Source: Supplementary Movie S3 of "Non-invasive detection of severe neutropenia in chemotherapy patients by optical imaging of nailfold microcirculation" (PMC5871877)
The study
The authors film capillaries through the skin of the ring finger of adults having high-dose chemotherapy and autologous stem-cell transplant, before chemotherapy and when neutrophils are very low. Three blinded raters tag "events": moving gaps in light absorption that are brighter than the surrounding flow and fill the capillary width.

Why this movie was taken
It illustrates a full-minute video of one capillary with the rater marks. Deep-blue light (420 nm) is used without dye; red cells absorb it and look dark. Left: motion-corrected capillary video, with a red outline that probably marks the segmented part. Right: spatio-temporal map, brightness along the capillary length (vertical) against time (horizontal). Bottom: apparently the whole-minute map. Crosses and ticks are rater marks, probably coloured as in the paper's figure: blue, rater 1; green, rater 2; yellow, rater 3. The dashed lines are not explained. Recorded at 60 frames per second for one minute; no scale bar or clock. Patient and time point are not stated.

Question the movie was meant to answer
What can be seen moving in the capillary, when and where do raters mark events, and how do the marks compare with the map?

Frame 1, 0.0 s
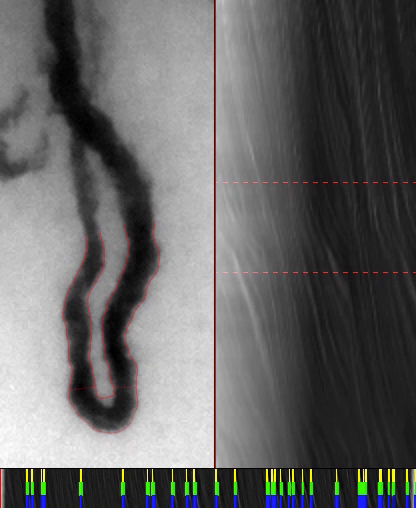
This is a nailfold capillary loop, a hairpin vessel that nourishes the skin. Blood enters through an arterial limb, probably the narrower one here, turns at the apex and leaves through the wider venous limb. Haemoglobin absorbs strongly at 420 nm, so packed red cells draw the lumen as a dark column, while the vessel wall itself stays invisible. White cells lack haemoglobin. In other nailfold work, a leukocyte about as wide as the lumen interrupts the red-cell column and travels as a pale gap (PMC7763965); red cells probably queue behind it while plasma opens ahead. A plasma gap without a leukocyte could look similar. The experiment asks whether such gaps can be recognised and counted, as a possible readout of neutrophil depletion.

At the start, red cells fill the loop continuously, with no obvious full-width gap. The blood is nevertheless moving: slanted streaks in the map show uneven absorption carried along the vessel. Most are thin and faint, probably small variations in red-cell packing, and none in this stretch carries a cross. The early brightening spans the whole length at once, so it is not a travelling cell. The dashed lines probably bracket the apex. Across the minute, the three raters' ticks largely coincide at irregular intervals, suggesting frequent, recognisable passages.

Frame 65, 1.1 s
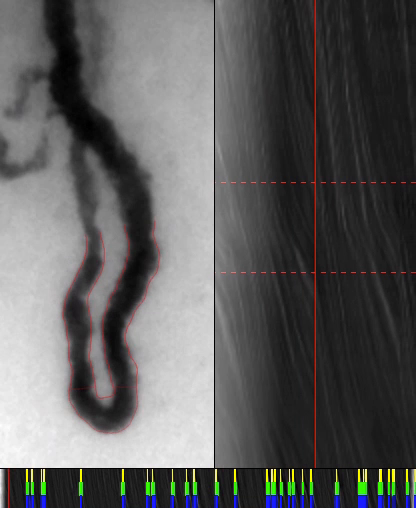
Red cells keep perfusing the loop without a recognisable leukocyte-type interruption. The dark column ripples at its edges and varies slightly in density, but no pale gap cuts across the lumen, and the raters leave this first second unmarked. Their agreement on silence matters as much as agreement on events: thin streaks crossing the map here were not taken for white-cell passages, and probably reflect uneven red-cell spacing or small plasma spaces.

The streaks also report flow speed. Many run steeply in the upper part of the map and less steeply below the probable apex, so blood slows along the loop, taking roughly 0.6–0.65 s to cross it. If the map starts in the narrower arterial limb, that fits conservation of flow into the wider venous limb. The streaks also bend, so speed probably varies with time as well as place.

The lumen stayed filled with red cells while the map's initial bright band passed, supporting a non-cellular cause such as illumination or brightness correction.

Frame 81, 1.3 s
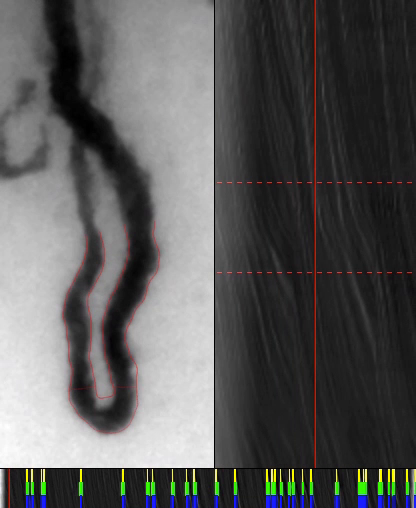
Red cells still stream through the main loop as a nearly unbroken column, but their packing is uneven. A faint paler patch lies partway down the narrower limb, and shortly afterwards the inner side of the bend looks lighter. That fits one red-cell-poor pocket carried toward the apex, supporting entry through the narrower limb, though two separate fluctuations remain possible. Neither pale area spans the lumen, and the raters leave this interval unmarked, so plasma between red cells probably explains it better than a leukocyte.

The thin neighbouring vessel behaves differently. Its dark segments break up and rejoin within a fraction of a second, probably because few red cells pass at a time, separated by plasma, although focus could contribute. Such gaps need no leukocyte, which shows why a pale space alone is weak evidence for one.

The two faint lines crossing the limbs near the bend sit at about the same fractions of loop length as the dashed lines, strengthening the apex interpretation.

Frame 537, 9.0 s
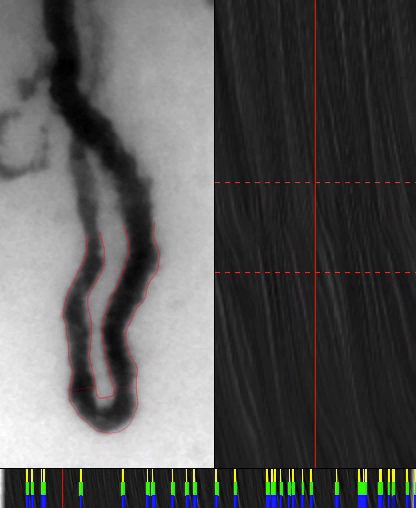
Cell-sized gaps now pass through the loop, entering at about 3.8, 4.5, 6.0 and 6.3 s, and between them red cells refill the lumen. Two raters trace twin lines at 3.8 s, so that one may be two gaps close together. At about 3.9 s a pale stretch occupies the narrower limb just above the bend, with crosses on it. Marked streaks start there and run toward the apex, so blood enters through this arterial limb. Bright streaks tend to be followed by unusually dark ones, meaning dense red cells arrive behind the gap. This fits a slow leukocyte with red cells queuing behind it, although no cell outline is resolved.

Beyond the apex the streaks broaden, fade and slant more, probably as red cells overtake or mix into the gap in the wider, slower venous limb. Crosses stop around the bend; one rater marks only near the entrance, so raters agree more on passages than on how far to trace them. Gaps cross in about 0.5–0.75 s.

By 9.0 s only thin, unmarked streaks remain. Even these speed up and slow down together in both limbs about every 0.66 s, more than twofold, so flow through the loop pulses, probably with the heartbeat at about 90 per minute.

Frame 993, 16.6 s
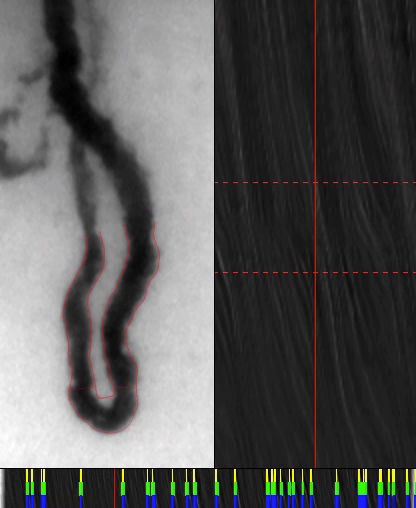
Only one cell-sized gap passes in these 7.6 seconds, at about 11.7 s; otherwise red cells keep the loop filled. The gap enters as a sharp pale streak with a dark band of dense red cells just behind it, again fitting a leukocyte holding back a queue. It crosses the mapped length in roughly 0.55 s. It dims past the apex but stays traceable down the venous limb, so red-cell mixing there was incomplete. All three raters mark it in the arterial limb, and one follows it into the bend.

About 1.6 s earlier, a broader, fainter pale band went unmarked. A plasma-rich pocket, or a leukocyte that let red cells slip past, could explain it.

From 13 s to 16.6 s only thin streaks cross, still quickening and slowing about every 0.67 s, so the pulsing needs no gap to drive it. With the ticks irregularly spaced, a few seconds of silence says little about neutrophil number; a longer count is needed.

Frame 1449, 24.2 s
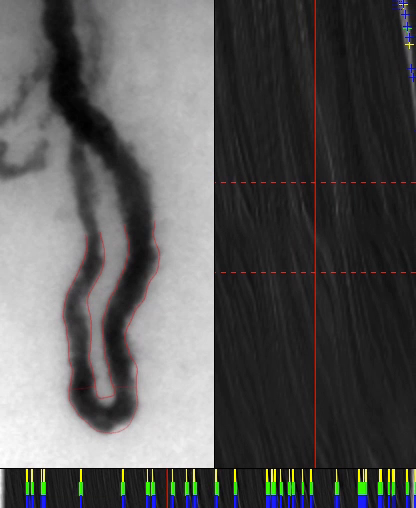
Three cell-sized gaps enter the loop, one at about 17.7 s and a close pair near 21.2 and 22.0 s, with red cells refilling it in between. At 17.8 s the first gap spans the full width of the arterial limb, with dark red-cell columns on either side. Dense red cells trail the gaps, again fitting a leukocyte that holds back a queue.

At 21.6 s the first gap of the pair appears as a pale patch in the venous limb just past the bend. It fades there, while its partner stays bright to the end of the map, so red cells probably refill gaps to different degrees. Each crosses in about 0.7–0.8 s and none produces a level streak, so no cell visibly stalls or sticks.

All three raters mark each passage; two trace it into the bend, the third only near the entrance. The pair could be bunched leukocytes or chance arrivals. At 24.2 s a faint, unmarked pallor in the arterial limb probably reflects looser red-cell packing.

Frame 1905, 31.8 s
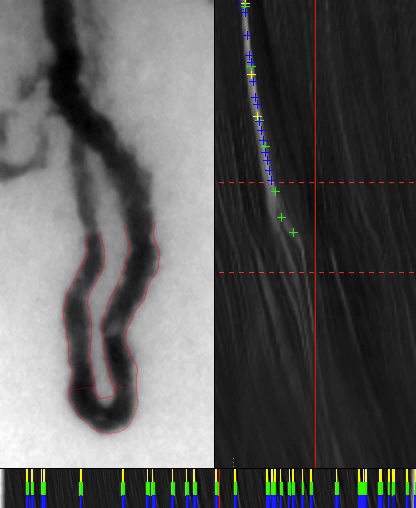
Four more cell-sized gaps enter the loop, at about 24.9, 26.9, 28.0 and 31.2 s, and all three raters mark each. Red cells fill the uneven intervals, and dense red cells again trail the gaps.

The 28.0 s passage is the most revealing. Upstream of the outlined segment, the arterial limb has almost emptied of red cells over several lumen widths, with one small dark clump isolated inside and a cross in the pale space. In the map the crosses follow the trailing edge of a broad pale zone. That fits a leukocyte at the rear with plasma and a few red cells ahead of it, though the cell itself is unresolved.

The 31.2 s gap slows and frays into several strands around the bend; by 31.8 s only a faint pale patch remains in the venous limb, probably because red cells have mixed in. Crossings here take about 0.8 s. Unmarked red-cell streaks have also slowed, by about a quarter since the first nine seconds, so the flow itself has slackened.

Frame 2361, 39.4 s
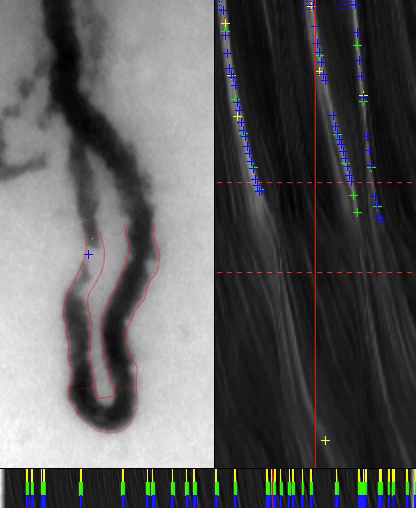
After one isolated gap at about 33.9 s, red cells fill the loop for almost 4 s until a cluster arrives: gaps enter at about 38.6 and 39.3 s, and the map places a third near 39.7 s. All three raters mark each. At 34.3 s the isolated gap has rounded the apex, where ragged red-cell clumps break into it, direct support for mixing in the wider venous limb.

At 39.4 s the second gap of the cluster opens at the outlined entrance, with packed red cells close behind and only wisps ahead. The cross sits toward its rear, as expected if a leukocyte trails a plasma space.

The third reaches the bend in about 0.16 s, against roughly 0.25–0.35 s for its predecessors. Through the quiet stretch before the cluster, unmarked streaks in both limbs still quicken and slow every 0.66 s, so where a gap falls in this pulse probably sets its speed. The 33.9 and 38.6 s gaps needed about 0.75 and 0.9 s to cross. One rater marks the 38.6 s gap deep in the venous limb.

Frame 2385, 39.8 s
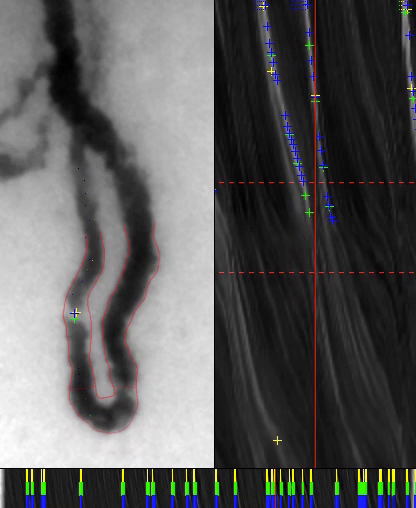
The blood flow surges through the loop as the second gap rounds the apex and the third enters. Until 39.7 s the second gap slows slightly as it descends the narrow arterial limb, with packed red cells behind it. Over the next tenth of a second, the third gap travels about twice as far as in the previous one, while pale patches from the second reach the venous side of the bend.

The red-cell column between them seems to advance as one, so the third gap's speed probably reflects faster flow through the loop. The surge falls on a fast phase of the 0.66 s cycle that was already running when no gap was passing. A heartbeat-paced pressure pulse therefore explains it better than lower resistance as a leukocyte leaves the narrow limb.

At 39.7 s the third gap spans several lumen widths above the outlined entrance; by 39.8 s it is shorter and greyer, probably because red cells have partly refilled it. All three raters still mark it, but no cell outline is resolved. The second gap is already breaking into red-cell clumps at the bend, supporting mixing there.

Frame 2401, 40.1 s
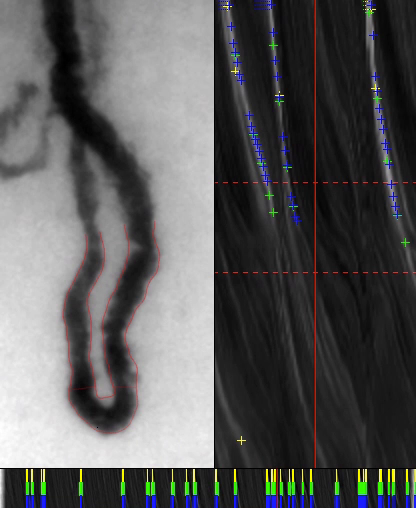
Red cells close over the third gap as it rounds the apex, and within a quarter of a second they again fill the arterial limb and bend as a nearly continuous dark column. At 39.9 s one rater's cross sits on a small pale patch where the arterial limb enters the bend; by 40.0 s no full-width gap remains there. In the map its single sharp streak splays into several faint strands beyond the apex, as expected if red cells mix into a plasma space. Any leukocyte would still be travelling on, but hidden among red cells and no longer countable.

The second gap persists better. A thin pale notch across the venous limb near the outlined exit matches its streak, giving a crossing of about 0.8 s. That streak steepens at the bend just as the third gap is fastest, supporting a loop-wide surge. The third gap's strands then flatten, as expected when the slow phase of the pulse follows, on top of slower flow in the wider limb.

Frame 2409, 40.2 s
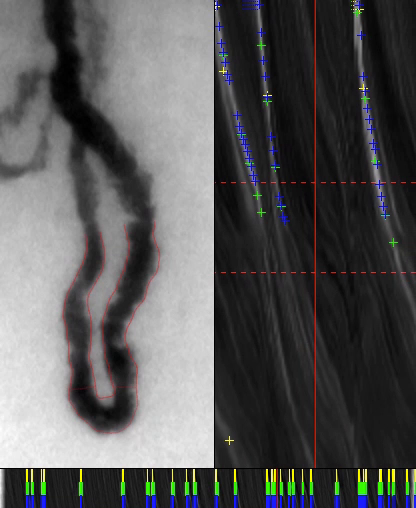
The second gap leaves the loop while remnants of the third climb the venous limb, so red cells again fill nearly all of the outlined vessel. The thin notch seen at 40.1 s near the venous exit has gone; just downstream, the limb now has a ragged, paler inner side beside a dark red-cell stream. That fits plasma from the gap being pushed to one side as red cells pass it, though a leukocyte could be hidden there. The matching streak reaches the end of the map now, confirming a crossing of about 0.8 s.

The third gap survives only as a small pale nick at the outer edge of the venous limb, moving from just past the bend toward mid-limb. Its faint strands run on to roughly 0.8 s, so its fast arterial passage did not shorten total transit, supporting a brief surge.

A grainy, unmarked pallor in the arterial limb probably reflects looser red-cell packing. The map places the next marked gap about 0.3 s away.

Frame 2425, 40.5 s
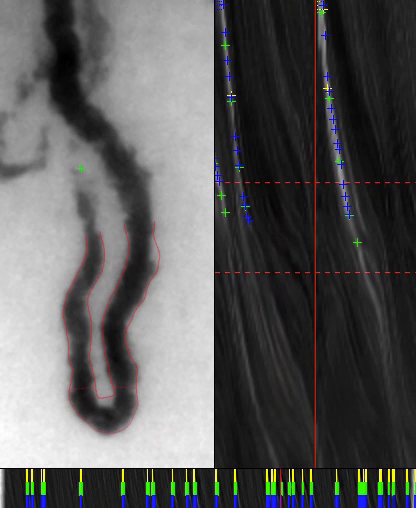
A new cell-sized gap arrives just as red cells finish erasing the last one. The remnants of the third gap leave the venous limb, which darkens into an even column, and the ragged pale inner side downstream of the outline washes away within about 0.2 s. No cell appears to lodge there.

In less than a tenth of a second, the arterial limb above the outlined entrance goes from grey to almost empty over several lumen widths, with a dark red-cell clump ahead and one rater's cross in the pale space. A leukocyte with plasma in front of it would fit, but the gap's rear lies near the overlying venous limb and no cell is resolved.

The map shows this gap reaching the bend in just under 0.2 s, nearly as fast as the third, which entered about 0.8 s earlier. Both descend during the fast part of the 0.66 s flow cycle, which favours a heartbeat-paced pressure pulse over relief from a departing leukocyte.

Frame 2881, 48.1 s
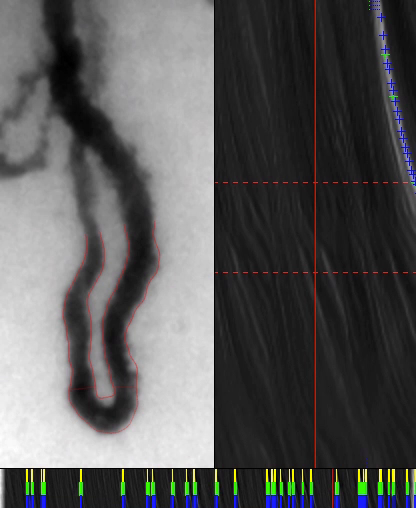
Five cell-sized gaps pass through the loop, entering at about 40.5, 41.8, 42.4, 43.7 and 45.0 s. After the last has crossed, red cells fill it without a marked break until 48.1 s, so arrivals remain irregular. All three raters mark each passage. At 41.8 s the arterial limb is again nearly emptied for several lumen widths above the outline; by 43.0 s red cells have refilled it, and a narrow pale notch near the venous exit marks the 42.4 s gap leaving.

Every gap reaches the bend in about 0.2 s or less. The 41.8 s gap slows through the apex, then speeds up just as the next one enters, so flow quickens along the whole loop. The 45.0 s gap enters fast though its predecessor left the narrow limb a second earlier, which weakens the departing-leukocyte explanation. Unmarked red-cell streaks quicken and slow every 0.65–0.66 s in both limbs, with or without gaps present, so flow pulses at about 90 per minute; that is a plausible heart rate, though no pulse was recorded. The map's next gap, near 48.6 s, descends more slowly.

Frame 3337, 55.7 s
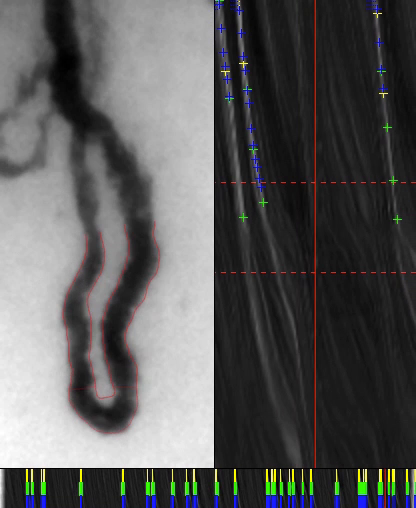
Six cell-sized gaps enter the loop, one at about 48.6 s, three between 51.9 and 52.9 s and a pair near 54.9 and 55.1 s, with red cells refilling it between groups. In the map, crosses again trace the trailing edge of the broad 48.6 s pale zone, as expected if a leukocyte follows plasma. At 51.9 s the arterial limb is nearly emptied at the outlined entrance, but no cell is resolved. All three raters tick every passage, while a fainter streak between the last two gaps of the trio goes unmarked.

The first three gaps need about 0.3 s to reach the bend; the later three need under 0.2 s. Unmarked streaks keep the same 0.65 s rhythm: the slow gaps enter as flow is falling toward its minimum, the fast ones while it is rising or near its peak. The pulse therefore sets how fast a gap descends, while gaps can enter at any point in it.

By 55.7 s the latest pair has left, and the venous limb beyond the outline is paler and ragged, probably from residual plasma.

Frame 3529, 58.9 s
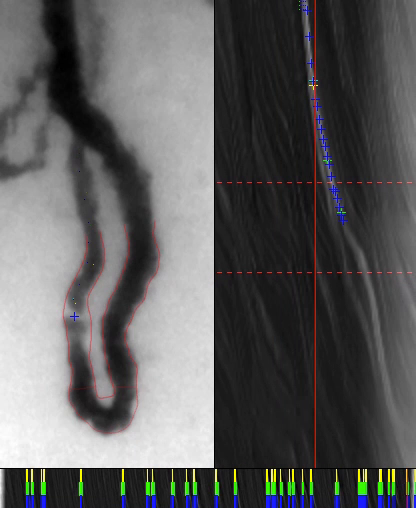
Three more cell-sized gaps enter the loop, at about 56.2, 56.9 and 58.8 s, with red cells filling the nearly 2 s before the last. All three raters mark each. At 56.8 s the arterial limb above the outline is nearly empty of red cells. At 58.9 s the latest gap spans the lower arterial limb, its cross near the rear and paler space ahead, again fitting a leukocyte trailing plasma, though no cell is resolved.

The first two reach the bend in about 0.2 s. The third enters fast and slows around the apex, and the map shows it speeding up in the venous limb about 0.6 s after its fast entry, supporting heartbeat-paced flow. The brightening along the whole vessel at the recording's end is not cellular.

The minute holds roughly 30 marked passages, unevenly spaced. Such traffic suggests many circulating leukocytes, perhaps the pre-chemotherapy state, but this movie alone cannot identify neutrophils or the time point.

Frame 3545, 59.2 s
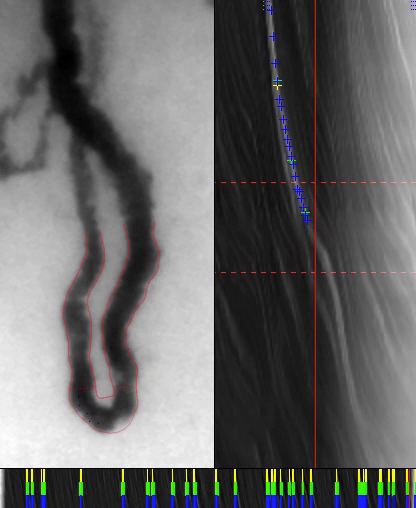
The gap loses its full-width form as it rounds the apex, probably because red cells begin slipping past in the wider bend. At 59.0 s it still cuts across the lower arterial limb, but by 59.2 s it is mainly a pale notch along the outer wall of the bend, with dark red cells continuous on the inner side. A leukocyte pressed against that wall would fit, as would a displaced plasma pocket; no cell is resolved. A fainter pale patch already entering the venous limb is probably plasma or loosened red cells ahead of it.

The gap covers progressively less distance in each tenth of a second, so it slows through the bend. In the map its streak steepens again beyond the apex, beginning about 0.5 s after entry, as the next fast phase of the roughly 0.66 s flow cycle arrives. Two raters follow it into the bend, one only near the entrance. Another marked gap appears at the map's very end.

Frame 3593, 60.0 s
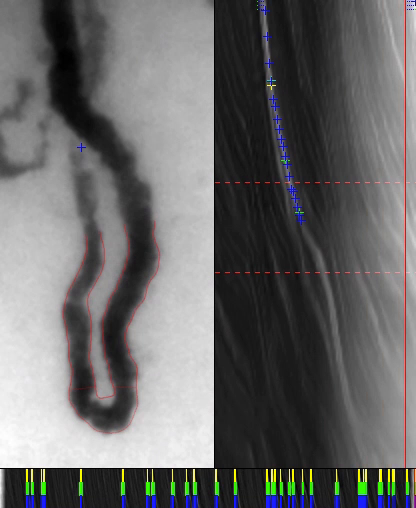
The pale gap runs up the venous limb and leaves the loop, and red cells close behind it as the next gap approaches. From 59.3 to 59.5 s it remains a notch on the outer wall, with dark red cells passing beside it. It keeps moving, so nothing sticks there. It covers more of the limb in each of these tenths of a second and is no longer visible in the outlined limb by 59.6 s, matching the steepened streak and giving a crossing of about 0.8 s. This late speed-up coincides with the next fast phase of the flow cycle, still without a recorded heartbeat.

Small ragged notches follow in the venous limb, probably leftover plasma. By 60.0 s the outlined loop is nearly all red cells, although the map brightens along its whole length, confirming a non-cellular cause.

At 60.0 s the arterial limb above the outline has lost most of its red cells, and one rater's cross marks the gap. It fits plasma with or without a leukocyte; the recording ends before its passage can be followed.

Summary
Red cells enter this capillary loop through the narrow arterial limb, round the apex and leave through the wider venous limb. Haemoglobin makes the packed red cells dark, so places without them look pale. In the first seconds, and during quiet spells such as 13–16.6 s and 46–48 s, red cells fill the loop with only thin density variations. Flow pulses throughout: these streaks quicken and slow about twofold every 0.66 s in both limbs together, and average flow slows by roughly a third over the minute. About 31 marked gaps cross at irregular intervals: around 4–6 s, one at 11.7 s, several from 17 to 34 s, a dense run at 38.5–45 s, and more from 48.6 s to the end. About three-quarters are followed by unusually dense red cells, as expected if a slow leukocyte holds back a queue; some also have paler space ahead, but no cell is resolved. Gaps cross in about 0.5–1 s. Beyond the apex red cells often break into them (34.3, 40.0 s), though some persist to the exit (11.7, 59.5 s). None visibly stalls within the mapped segment.

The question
The movie answers it partly. What visibly moves is the red-cell column and the pale gaps within it. Raters mark gaps mainly in the arterial limb, from just above the outline to around the bend. Their crosses follow bright map streaks, often along the trailing edge (28.0, 38.6, 48.6 s), and leave thin streaks unmarked (16.6, 48.1 s). Agreement on passages is strong: the ticks largely coincide, although one rater often marks only near the entrance. A few broader or fainter streaks go unmarked, at about 10.1 s for example, so the threshold is a judgement. Such agreement is not general: in the paper's Movie S4, a blurrier loop, one rater marks many events, another one, and the third none. The movie cannot show that gaps contain leukocytes, still less neutrophils, or identify the clinical time point.

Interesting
First, flow pulses at about 1.5 cycles per second, roughly 90 per minute. The rhythm is regular and continues when no gap is present, so confidence in it is high; that it is the heartbeat is likely, but no pulse was recorded. The phase in which a gap enters largely sets its descent time, about 0.1–0.2 s in fast phases and 0.2–0.33 s in slow ones. A simultaneous pulse recording would test the cause.

Second, gaps differ in how they survive the apex. Some fray into strands (31.2, 40.0 s), while another becomes an outer-wall notch that persists up the venous limb (59.2–59.5 s). I am confident of the difference. Leukocytes might preserve gaps while plasma pockets mix away, but this is speculative; labelled leukocytes in an animal capillary or a curved microchannel could test it.

Third, the apparent bunching of passages between silences of several seconds needs no special cause: the spacing is no more clustered than random arrivals would give. Thirty gaps are too few to exclude mild bunching upstream. If arrivals are random, a one-minute count near 30 carries a chance error of about a fifth, so longer recordings or several neighbouring capillaries would make a count more reliable.

